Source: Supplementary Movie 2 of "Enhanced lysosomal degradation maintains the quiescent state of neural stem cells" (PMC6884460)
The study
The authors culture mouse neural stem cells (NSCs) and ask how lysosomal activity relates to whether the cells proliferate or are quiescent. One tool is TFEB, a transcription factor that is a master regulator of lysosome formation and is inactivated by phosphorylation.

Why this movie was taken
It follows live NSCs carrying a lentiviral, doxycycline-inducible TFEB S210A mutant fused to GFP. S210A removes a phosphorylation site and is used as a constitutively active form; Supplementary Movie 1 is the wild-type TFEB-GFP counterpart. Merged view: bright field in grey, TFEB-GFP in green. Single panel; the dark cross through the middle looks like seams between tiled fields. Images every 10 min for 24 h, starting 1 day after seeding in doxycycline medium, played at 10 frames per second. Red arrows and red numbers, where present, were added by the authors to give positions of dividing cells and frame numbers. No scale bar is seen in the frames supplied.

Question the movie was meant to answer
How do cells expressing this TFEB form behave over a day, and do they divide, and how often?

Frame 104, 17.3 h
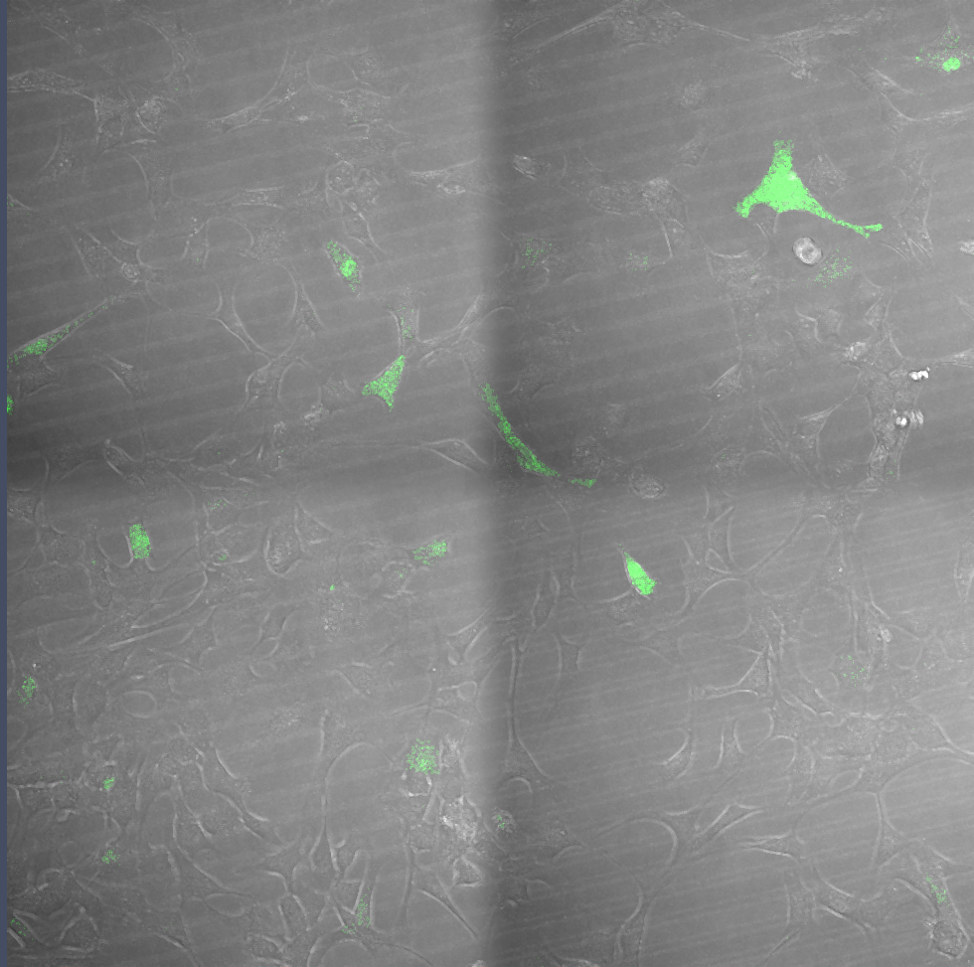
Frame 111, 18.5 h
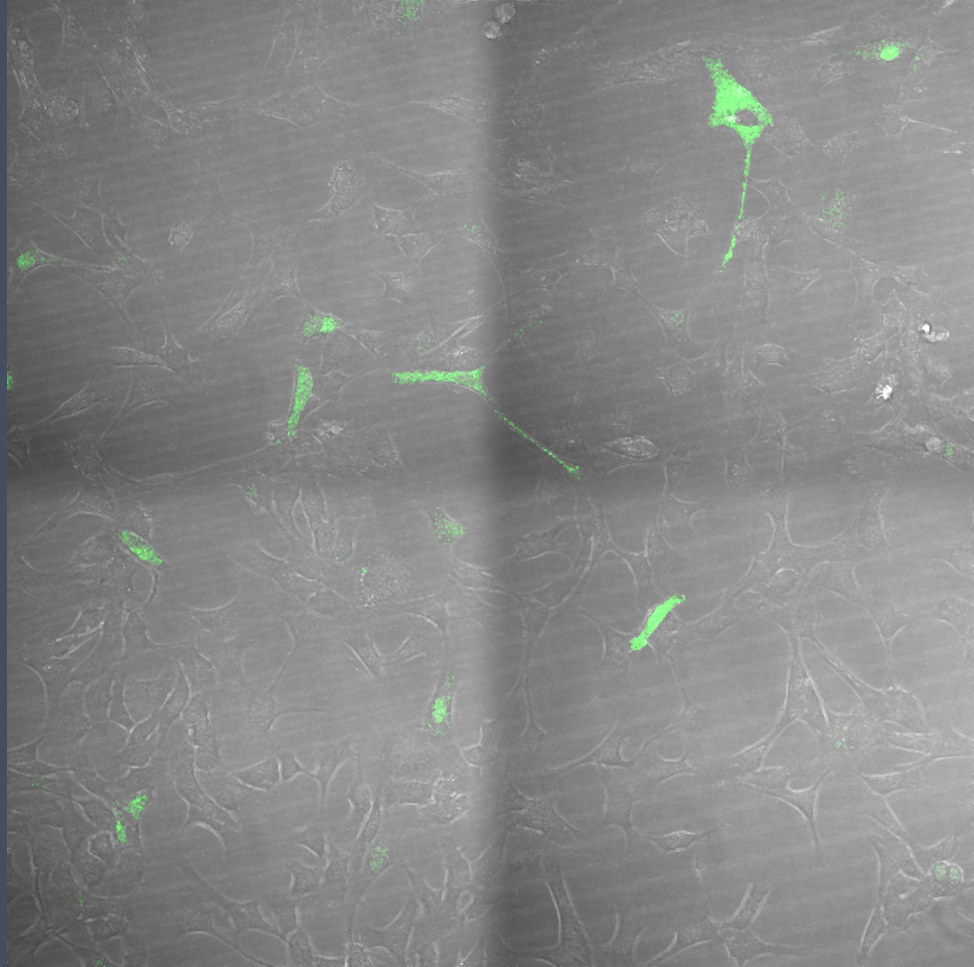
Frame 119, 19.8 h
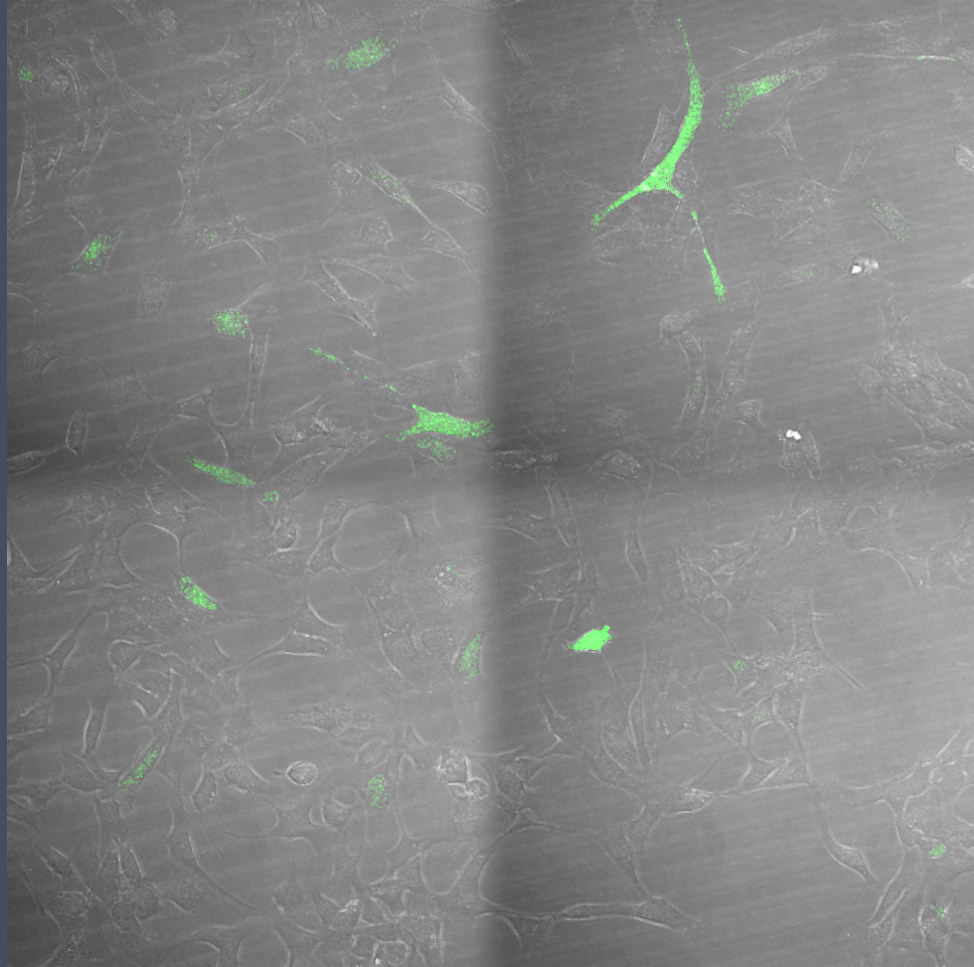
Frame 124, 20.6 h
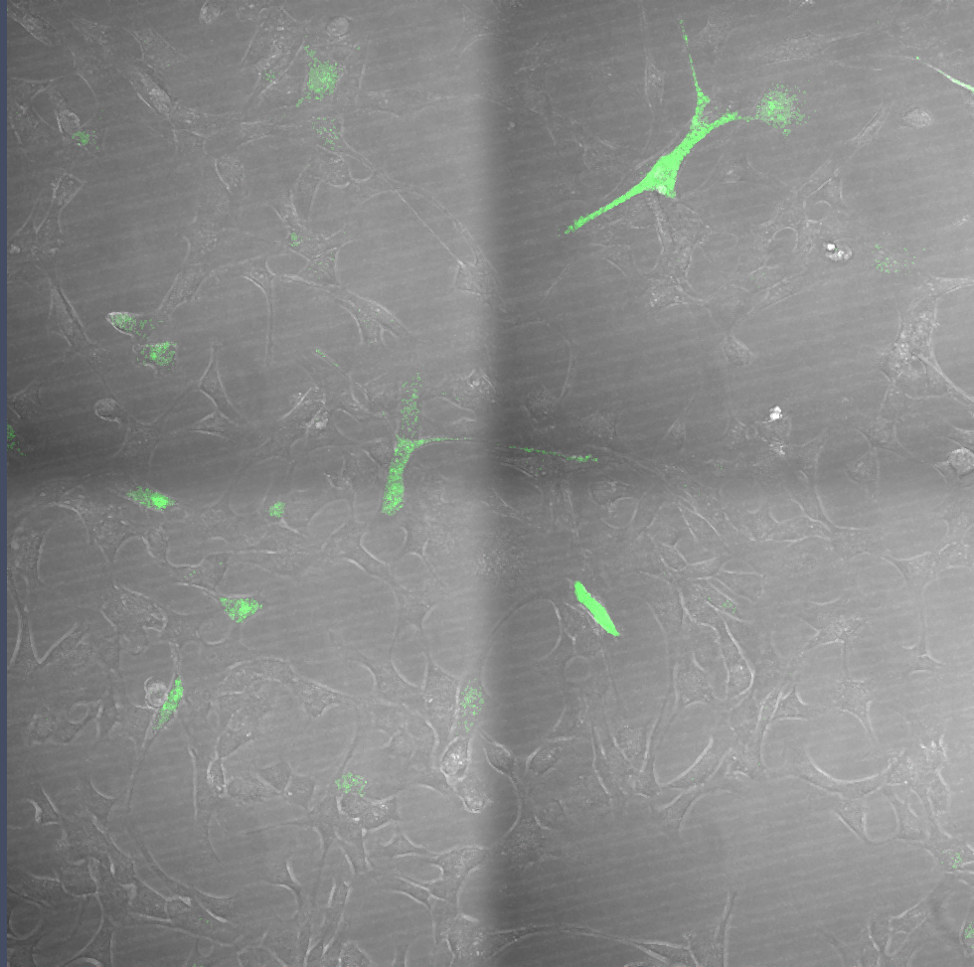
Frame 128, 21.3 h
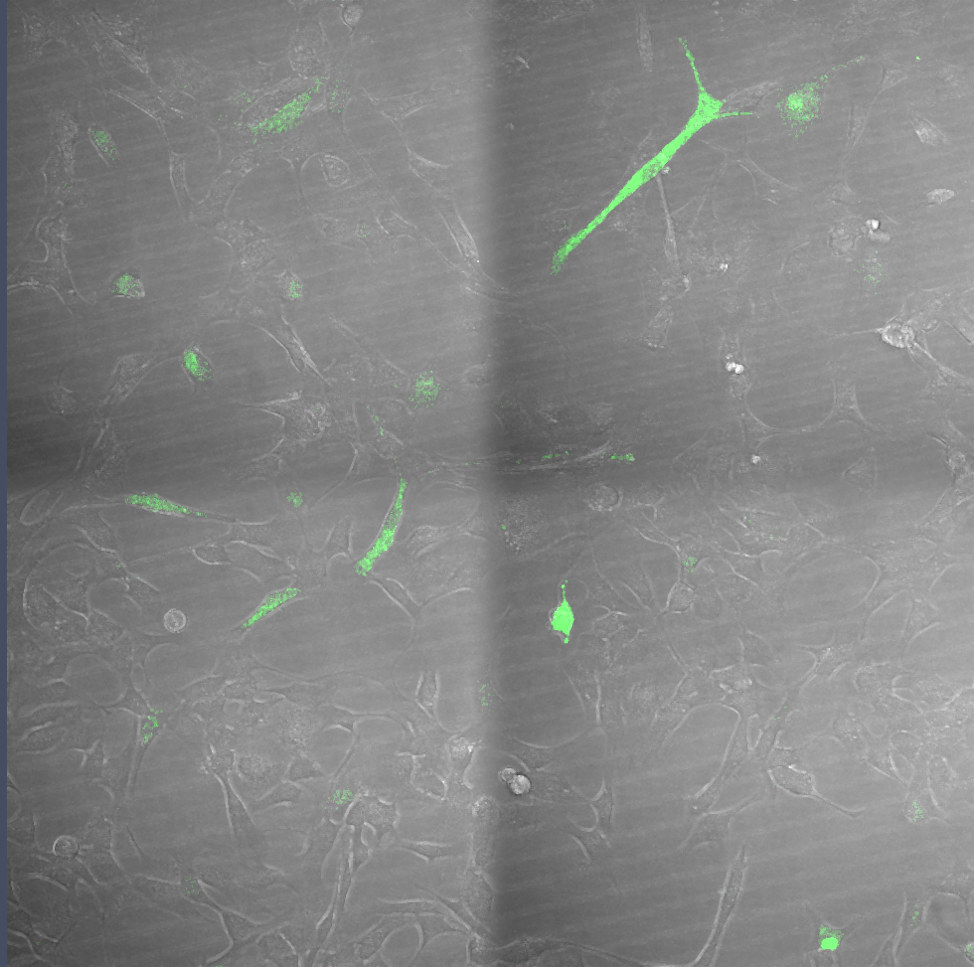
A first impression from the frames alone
One interphase cell passes through compact, diffuse and again compact TFEB S210A-GFP in about five hours. Seen: the signal is a compact patch at 17.3-18.5 h, diffuse at 19.8-20.6 h, then a small bright round patch inside a granular halo from 21.3 h, sharpest at 22.0-22.5 h. At 21.8-22.0 h the halo remains visible around the patch, so the whole cell has not simply contracted. This is the cleanest case in the movie for reversible nuclear enrichment. Inference: a form used as constitutively active still undergoes regulated import and export, perhaps through other phosphosites. Established: other TFEB sites and nuclear export are known to control localisation.

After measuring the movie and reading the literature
Mutant TFEB leaves and re-enters one nucleus
In one crawling neural stem cell, a TFEB mutant treated as permanently active gathers in a patch that is probably the nucleus, spreads through the cell and gathers again within about five hours; two other mutant cells show weaker versions of this.

The decisive tests cannot be run on this file: there is no DNA marker, no volume dye and no export inhibitor, and the display is thresholded and probably clipped. What follows is therefore a confirmed redistribution, a likely nuclear location and an untested cause.

TFEB is held in the cytoplasm when phosphorylated. S210A removes one site and is used here as constitutively active. Following one S210A cell in every frame from 104 to 142, I find a compact, nucleus-sized patch (core/ring 8.5-12.8, frames 104-113), then a diffuse signal (2.6-3.7, frames 120-126), then a compact patch again (7.0-9.9, frames 130-136). Each change takes about 30-40 minutes. The patch is lost once more by frames 139-142, but without a gain in the ring, so that loss may be dimming or focus.

The strongest control is shape: at frames 126 and 131 the green area is equal (1674 and 1673 pixels), yet the ratio doubles from 3.7 to 7.0 as core rises and ring falls. Against this reading, the ratio correlates with area at -0.72 over frames 120-136 and with global sharpness at 0.49. Area itself shrinks as the halo dims, and local sharpness gives correlations of 0.13 and -0.51, so neither explains the sequence well, but neither is eliminated.

How general is it? Including the target, 3 of 30 bright S210A tracks return to compact; two are weak. Automatic counts depend on the threshold: at a looser setting 7 of 30 S210A and 8 of 134 wild-type tracks switch twice. Compact frames are commoner in S210A (22.5% against 2.6%), although the dimmest cells show the reverse. Wild type is not a clean negative: track 2 and probably track 1 lose a compact patch once, and track 63 keeps one for hours. I therefore claim neither pulsing nor mutant specificity.

Published work makes the event unsurprising. Wild-type TFEB-GFP in fed MCF7 cells was seen to enter the nucleus and return within 20 minutes, and S211A is still exported (PMC6041281). S211A also keeps S142/S138 phosphorylation and near-normal export (PMC6098152). Whether those sites act in this cell is inference.

The source paper reports a fixed-time nuclear bias (Fig. 5c) and uses the movies to count divisions (Supplementary Fig. 5). It gives no localisation time course. What remains new is small: a spontaneous leave-and-return over hours in an S210A neural stem cell, clean in one cell. It is a useful caution that "constitutively active" need not mean permanently nuclear.

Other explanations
1. Thickness or shape (10%). For: C/R against green area r = -0.72 in f120-136. Against: equal area at f126 and f131 with C/R 3.7 and 7.0. Needs a volume dye.
2. Focus (6%). For: r = 0.49 with global sharpness, and the non-reciprocal final loss. Against: local sharpness gives r = 0.13 overall and -0.51 in f120-136, opposite in sign; core and ring change reciprocally until f136.
3. Patch outside the nucleus (7%), such as a perinuclear cluster. Against: smooth, round, and on a bright-field oval at f112. Needs a DNA marker.
4. Identity swap or overlap with the bright neighbour (2%). Against: continuous frames, and the halo persists after contact ends.
5. Mitosis of this cell: no rounding or daughters seen in f104-142.
6. Shared response of the culture: not supported (target against mean of other cells r = 0.26; individual tracks -0.43 to 0.57), but only 3-7 tracks are available per frame, so it is not excluded.

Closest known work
PMC6041281 (opened, passages), nearest. Live wild-type TFEB-GFP in fed MCF7 cells accumulates in the nucleus and returns within 20 min in some cells; leptomycin B strongly raises nuclear S211A, so export does not need S211. Same: spontaneous reversible enrichment, and an exportable mutant. Left as new: a spontaneous leave-and-return followed over about five hours in an S210A neural stem cell, clean in one cell.
PMC6098152 (opened, passages): continuous CRM1 shuttling; S211A export only marginally impaired by photobleaching, S142/S138 phosphorylation kept. HeLa, imposed conditions.
PMC4896000 (opened, passages): TFEB heterogeneity by imaging cytometry over a time course, without the tracking of single cells in the passages read.
PMC12697359 (opened, passages): stimulus-driven import, then export.
PMC13325521 (not opened; abstract): RelB oscillations, a different factor.

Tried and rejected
- My earlier statement that the compact state is absent in wild type: withdrawn (tracks 1, 2, 63).
- My earlier count of three episodes in track 12: withdrawn. The f67-72 episode is cropped by the image edge and f40-48 is mostly below threshold; only f55-60 is clear.
- Automatic counting: edge-excluded, two or more switches in 5 of 30 S210A and 2 of 134 wild-type tracks at N>6, C<4; 7 of 30 and 8 of 134 at N>5, C<4; 4 of 30 and 2 of 134 at N>7, C<4. Sensitive to threshold, and it misses real compact wild-type cells such as track 63. Track 24 is ambiguous (dim, crosses the dark seam).
- Compact cell-frames (C/R>6): 22.5% S210A, 2.6% wild type, edge-excluded. Brightness-matched: 30.6% against 3.8% (mean 20-30) and 16.5% against 0.3% (30-60), but reversed in the dimmest bin, 4.8% (n=21) against 9.3% (n=75).
- Total intensity and a regular period: not interpreted.
- An earlier remark on distances between cells on the stage was not measured and is dropped.

